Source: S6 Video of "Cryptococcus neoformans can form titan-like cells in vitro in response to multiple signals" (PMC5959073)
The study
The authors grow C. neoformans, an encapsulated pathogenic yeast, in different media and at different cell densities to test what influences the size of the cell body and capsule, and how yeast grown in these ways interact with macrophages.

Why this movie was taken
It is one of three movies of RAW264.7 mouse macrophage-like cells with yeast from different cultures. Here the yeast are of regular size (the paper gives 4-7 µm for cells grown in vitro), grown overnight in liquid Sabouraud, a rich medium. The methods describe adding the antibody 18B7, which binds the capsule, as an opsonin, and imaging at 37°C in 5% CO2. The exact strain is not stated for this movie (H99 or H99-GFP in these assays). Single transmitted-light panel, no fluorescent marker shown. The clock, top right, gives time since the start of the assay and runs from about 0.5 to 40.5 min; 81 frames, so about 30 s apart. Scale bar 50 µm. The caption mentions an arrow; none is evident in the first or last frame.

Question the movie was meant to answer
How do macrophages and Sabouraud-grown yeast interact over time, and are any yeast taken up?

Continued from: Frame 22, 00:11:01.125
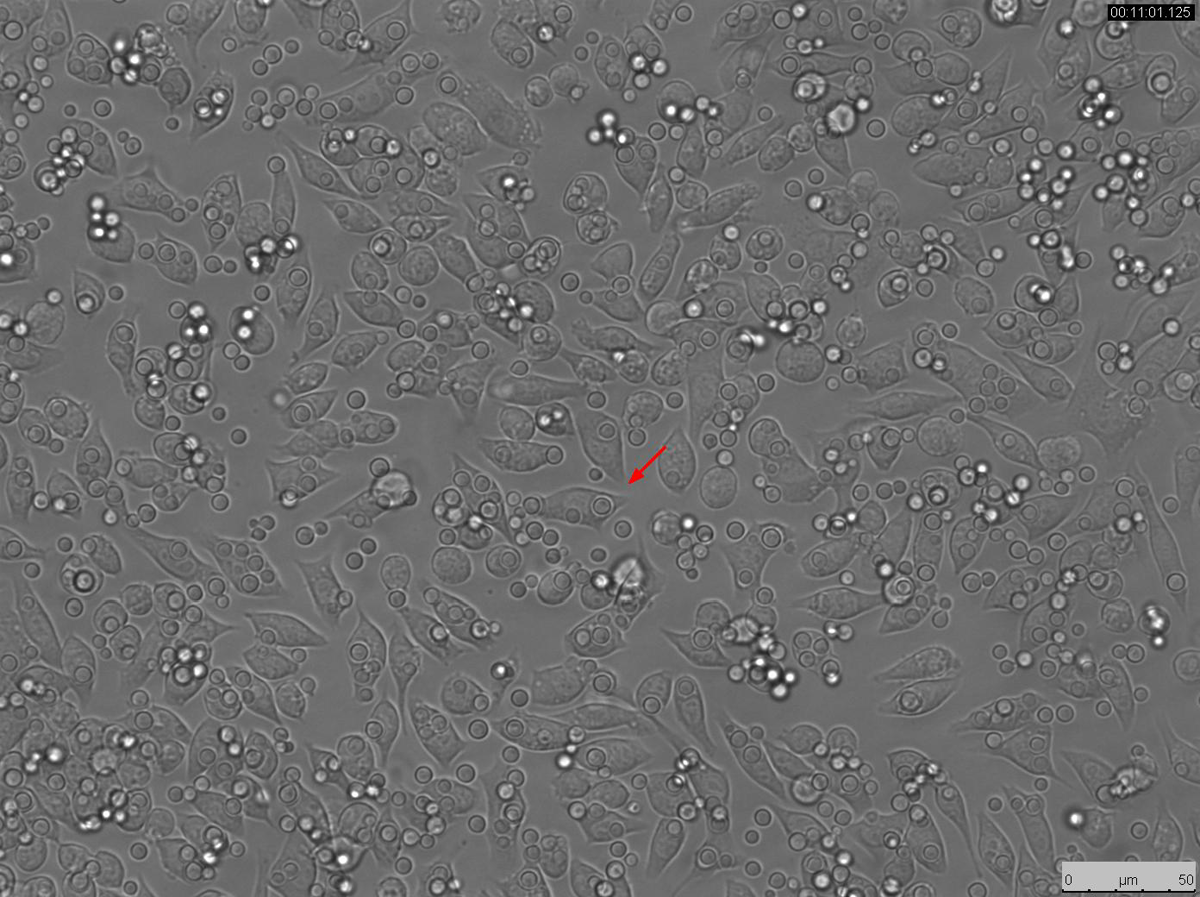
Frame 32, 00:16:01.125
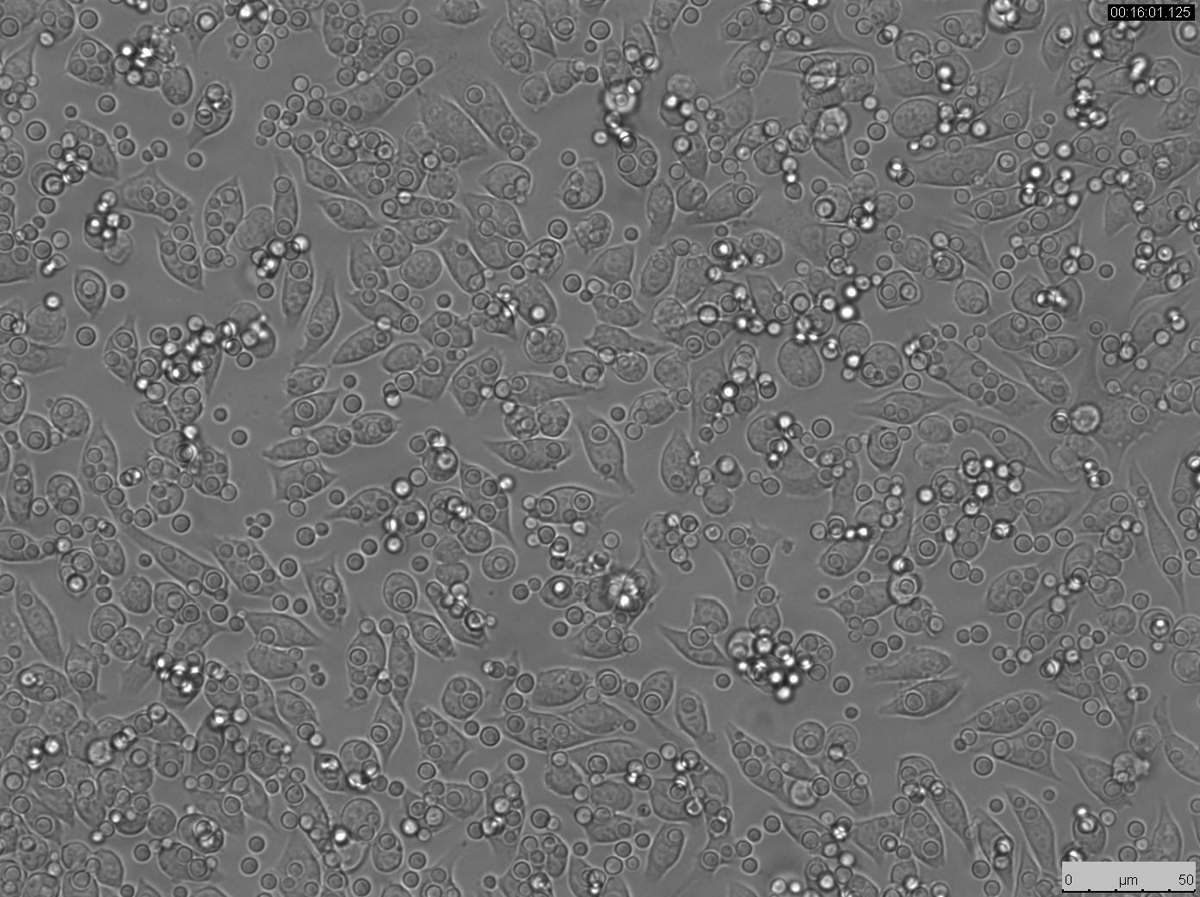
The arrowed macrophage carries its first yeast well into the cell body. The yeast moves about 7 µm further between 11 and 16 min, mostly from 12 to 14.5 min, faster than its earlier slow creep. A nearby macrophage and its yeast stay in place, which argues against field drift. Retrograde actin flow, or motor-driven movement of a phagosome toward the cell centre, could produce this. Sustained transport favours real internalisation over a yeast resting above a spreading cell, although a surface-bound yeast can also be dragged backward, so closure is strongly suggested but not proven.

The same cell adds a third yeast at its opposite end. The tip that pressed against it at 11 min shows a rim around it by about 13.5 min, and by 15 min the yeast lies within a smooth, rounded cell end. This macrophage has therefore gone from no yeast at 7 min to three within its outline, and it is becoming shorter and more compact.

Supply has not slackened. Bright yeast build up over the macrophages above and to the right of this cell from about 13.5 min, and many remain bright, so they are probably stacked rather than ingested. A textured round cell also lands on a thinly spread macrophage by 13.5 min and stays there, supporting the settling-macrophage guess.

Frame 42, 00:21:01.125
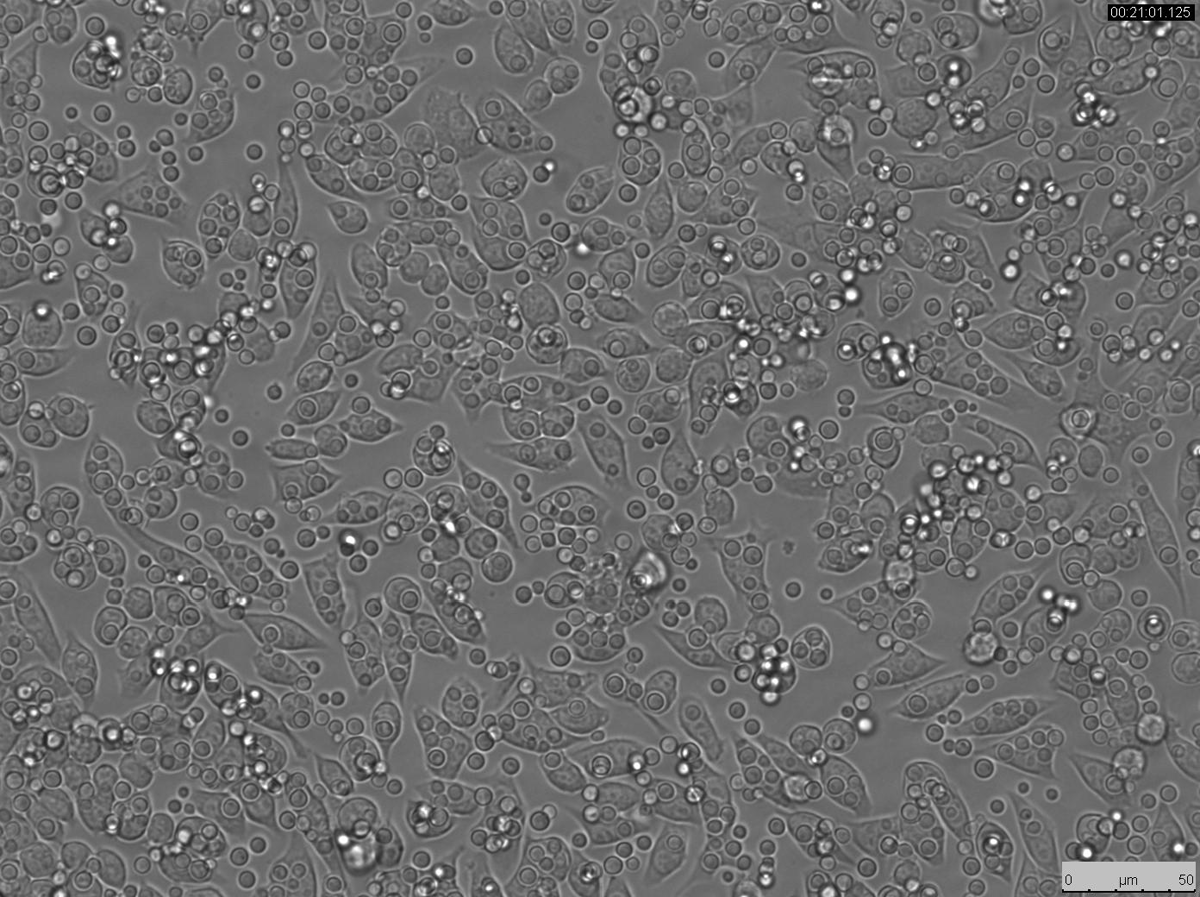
Clusters of yeast can be gathered onto one macrophage. A rounded macrophage right of centre has a loose chain of bright yeast along one margin by 18.5 min. The chain draws together against the cell by 19.5 min and sits over it as a compact cluster by 21 min. Fcγ-receptor binding and actin-driven surface movement could reel in antibody-coated yeast this way, and 18B7 may also bridge neighbouring capsules. Drift and settling could contribute, and the yeast are still bright, so this shows capture rather than ingestion.

Loading continues in cells already followed. The first arrowed macrophage, with three yeast at 16 min, has about five rings within a shorter, rounder outline by 21 min, as further yeast are taken in at the end that received the third. A long macrophage near the top, with a yeast toward each end at 16 min, has shortened into a broad, compact cell with yeast still inside, as if carried along. Firm surface attachment could do the same.

Elsewhere a pile of bright yeast persists over other macrophages, so many yeast are still outside. Another textured round cell settles in open space by 20 min.

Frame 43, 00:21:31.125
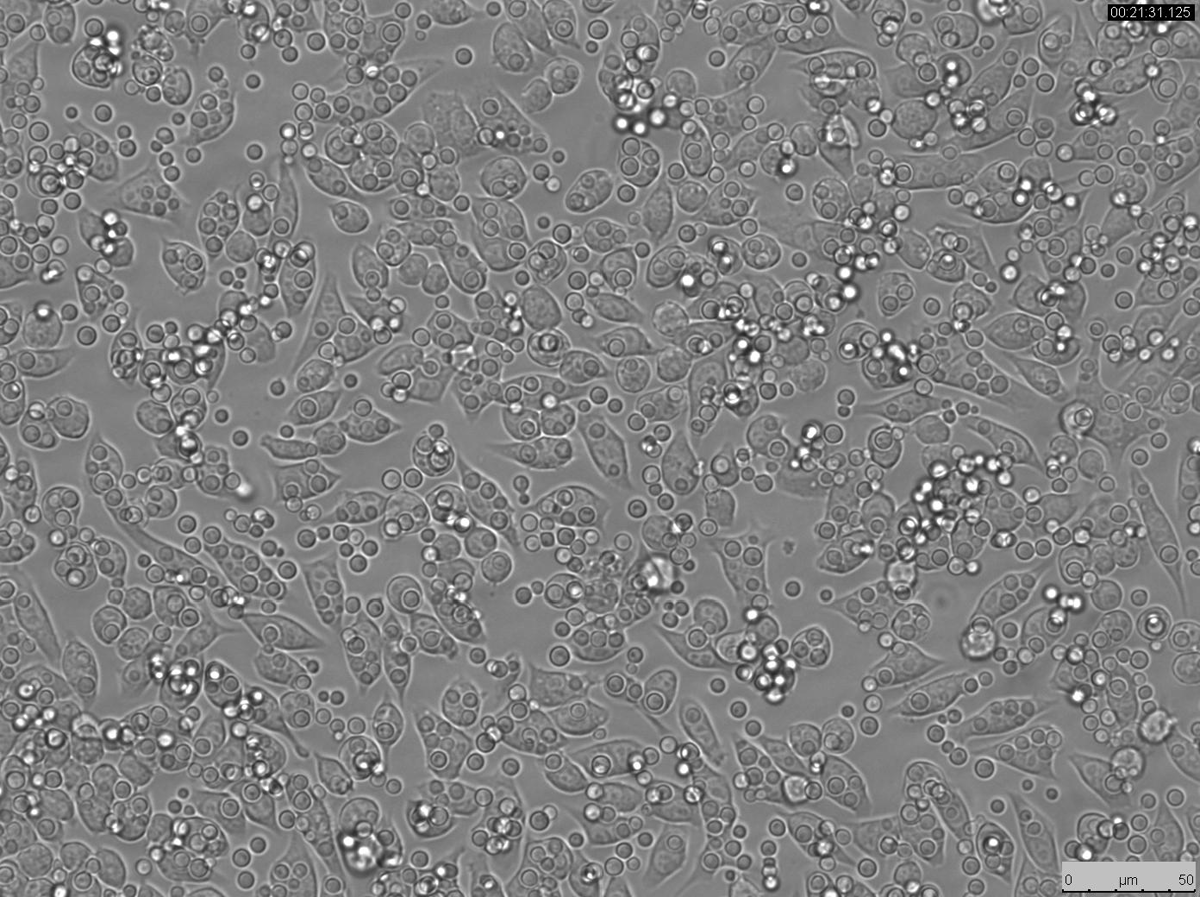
Delivery dominates this half-minute: yeast keep landing, and no macrophage visibly closes membrane around a new one. In open space near the centre of the field, a bright out-of-focus yeast at 21 min is replaced by two dimmer yeast within an existing small group, which fits a pair, or a mother and bud, settling onto the substrate. Another bright yeast appears on an elongated macrophage nearby, and several more bright yeast now sit against a rounded macrophage near the top that already carried some. These are contacts, and the antibody-coated capsules may be engaging Fcγ receptors, but their brightness still places them above the focal plane.

In a crowded central group, a faint patch on a macrophage sharpens into a bright-rimmed fold. This could be an actin-driven membrane ruffle rising from the cell, although it encloses no identifiable yeast. Most macrophages hold their shape with yeast still inside their outlines, so this interval adds no new test of internalisation.

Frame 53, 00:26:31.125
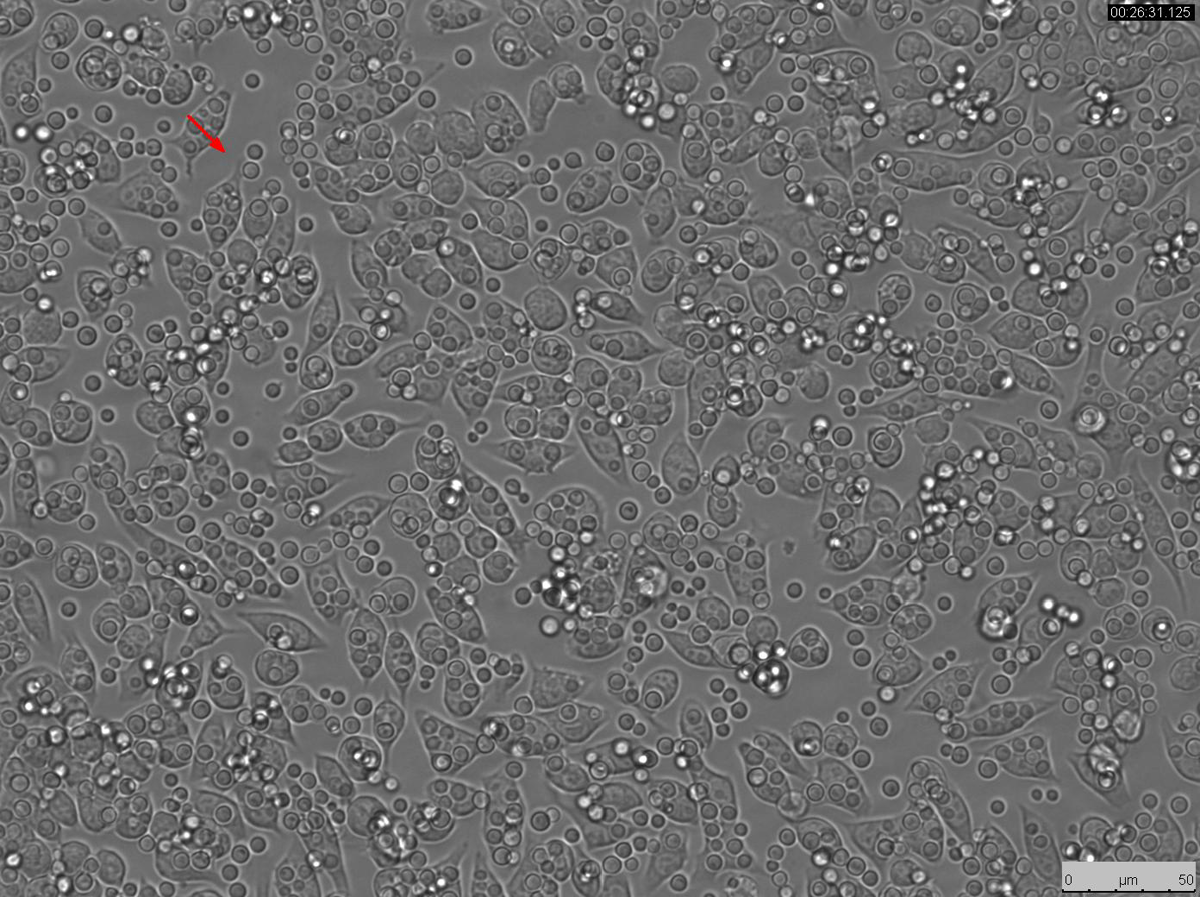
The loosely attached macrophages that settled earlier now appear to be engaging the substrate and their neighbours. Several smooth textured spheres become irregular and fold-bearing. One, beside a macrophage already loaded with yeast, shifts onto it and throws up bright crescent folds by about 24 to 25 min, and others flatten or lose their round outline. Adhesion followed by actin-driven ruffling and spreading would explain this, and it strengthens the view that these cells are macrophages, although contact with yeast could also provoke ruffles.

From 25 min the authors' arrow marks a second encounter. A macrophage with several yeast already inside its outline has a pointed end directed toward free yeast nearby. By 26.5 min its tip lies close to the nearer yeast, but nothing encloses it, so this is approach or first contact. If it is taken, yeast already held will not have exhausted this cell's capacity. The first arrowed macrophage, no longer marked, already argues that way: it shows about six or seven rings by 26.5 min.

A new bright yeast cluster arrives by 25 min on the crowded central group. The cluster gathered right of centre at 21 min does not last: from about 22 min it opens into strings along the margins of that macrophage and its neighbour. The group that landed on a rounded macrophage near 7 min does stay compact and bright.

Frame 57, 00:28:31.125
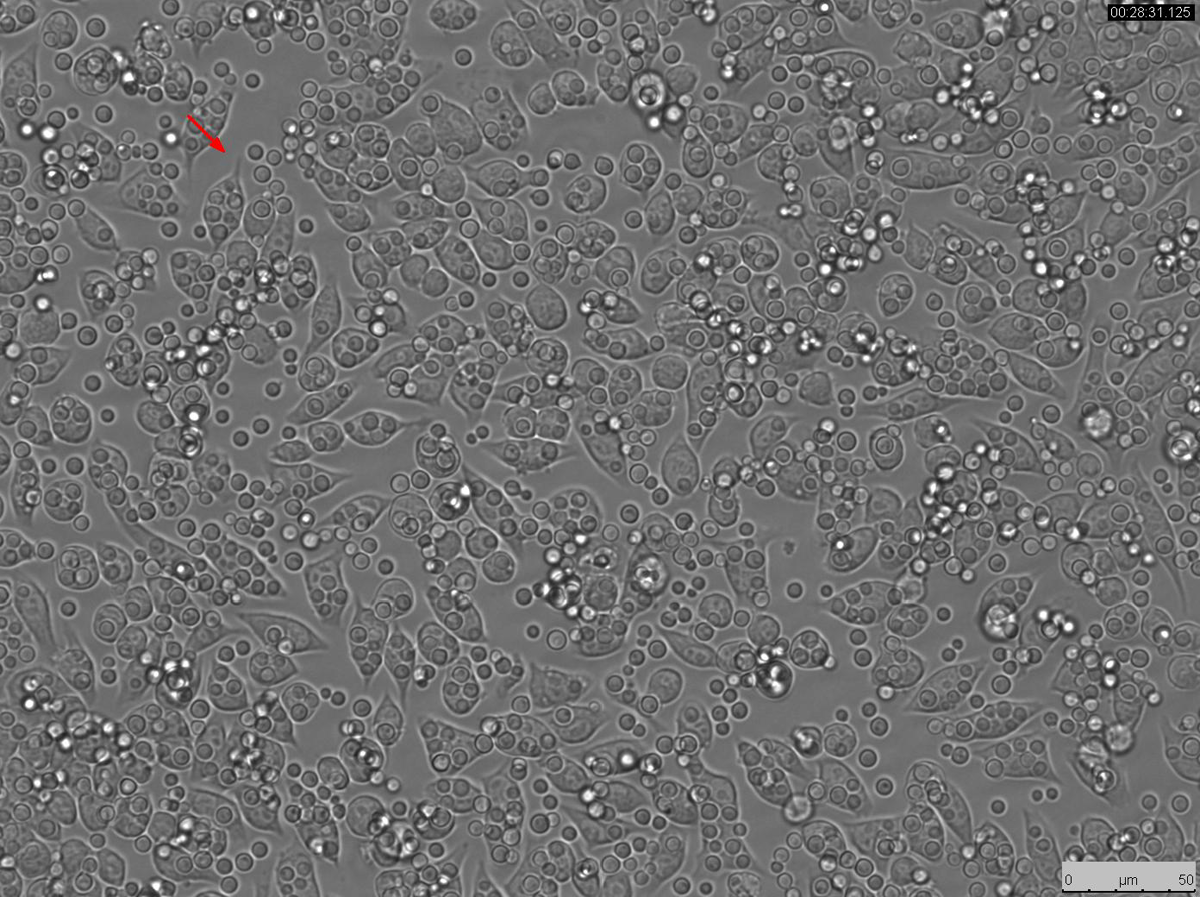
The arrowed macrophage probes toward free yeast but has not captured one. Its pointed end lengthens from a blunt taper into a thin spike running up beside the nearest yeast, probably a narrow actin-supported protrusion. The yeast stay outside its outline and shift only slightly, while those already within the cell body remain there, so reaching is shown but engulfment is not.

The compact group that landed on a rounded macrophage near 7 min now changes. At 26.5 min it is several separate bright spheres; by 27 to 27.5 min they give way to one rounded, strongly refracting body with fewer distinguishable yeast, which persists at 28.5 min. The macrophage beneath may be rounding up or raising membrane around them, as Fcγ-receptor-driven actin cups would, but yeast sinking or stacking could look similar.

Other loaded macrophages keep the surface relief they already had. One on the right, with a ring-like yeast under a bright folded cap since about 23 min, brightens briefly at 27 to 28 min and returns to its earlier state. Ruffling or a small change in height both fit.

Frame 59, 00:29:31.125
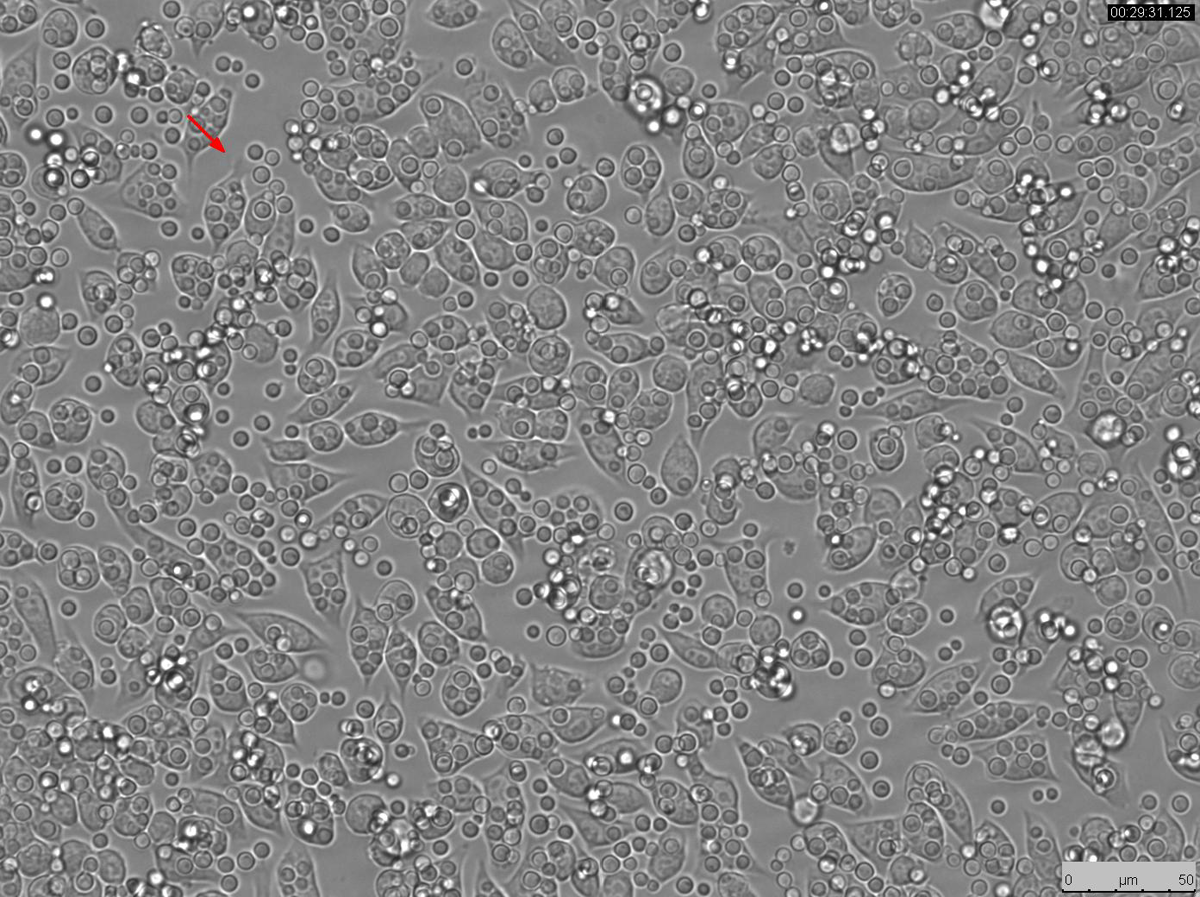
Macrophages hold yeast on mobile surfaces, but no new engulfment is completed. Near the centre, a rounded macrophage with a ring-like yeast inside its outline also carries a bright yeast at its edge; at 29 min that bright yeast lies over the top of the cell, and it is still there at 29.5 min. The cell's outline keeps its size and round shape, so the change is probably movement of a bound yeast over the upper surface, by actin-linked transport or simple rolling, and not contraction of the cell.

The group that landed near 7 min argues against enclosure: its single rounded body again resolves into several bright parts by 29.5 min, so stacking or a passing ruffle now seems more likely. The arrowed macrophage's thin spike becomes shorter or fainter and the neighbouring yeast remain outside, so reaching has not led to capture.

Delivery continues. A bright yeast newly appears at the edge of an elongated macrophage in the upper centre and another lands in open space right of centre. A large blurred disc in open space in the lower left is something still high above the substrate, either a yeast or a loose cell.

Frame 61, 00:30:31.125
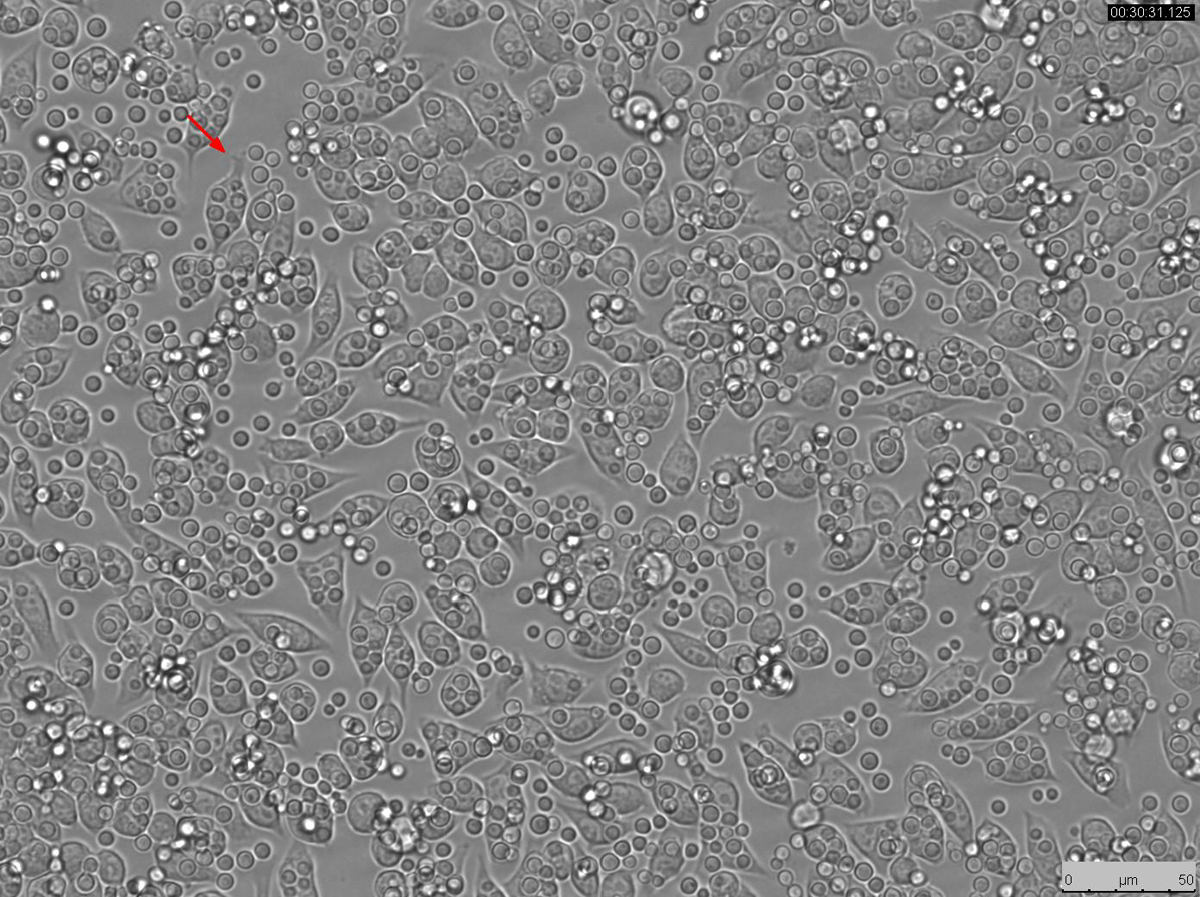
Yeast on and around the macrophages settle or shift, while the cells themselves change little. On the round central macrophage, the bright yeast that lay over the top at 29.5 min moves to the cell's edge at 30 min and projects beyond it by 30.5 min. The ring-like yeast within the outline is now easier to see and the outline is unchanged. A yeast held on the surface can therefore move across a cell without being taken in, so bright yeast over a macrophage should not be counted as ingested. A macrophage to the right does change: its bright folded cap loses glare at 30 min and leaves a clear yeast-like ring within a rounded outline, as a ruffle subsiding or a cell spreading would.

The arrowed macrophage's thin tip now looks slightly broader beside the free yeast, which stay outside. Its protrusion is probably still being remodelled, without capture.

Two arrivals finish settling. The bright yeast at the elongated macrophage in the upper centre becomes a sharp ring lying between that cell and its neighbours by 30 min. The blurred disc in the lower left resolves at the same moment into a single sharp yeast on the substrate, so it was a yeast falling, not a macrophage.

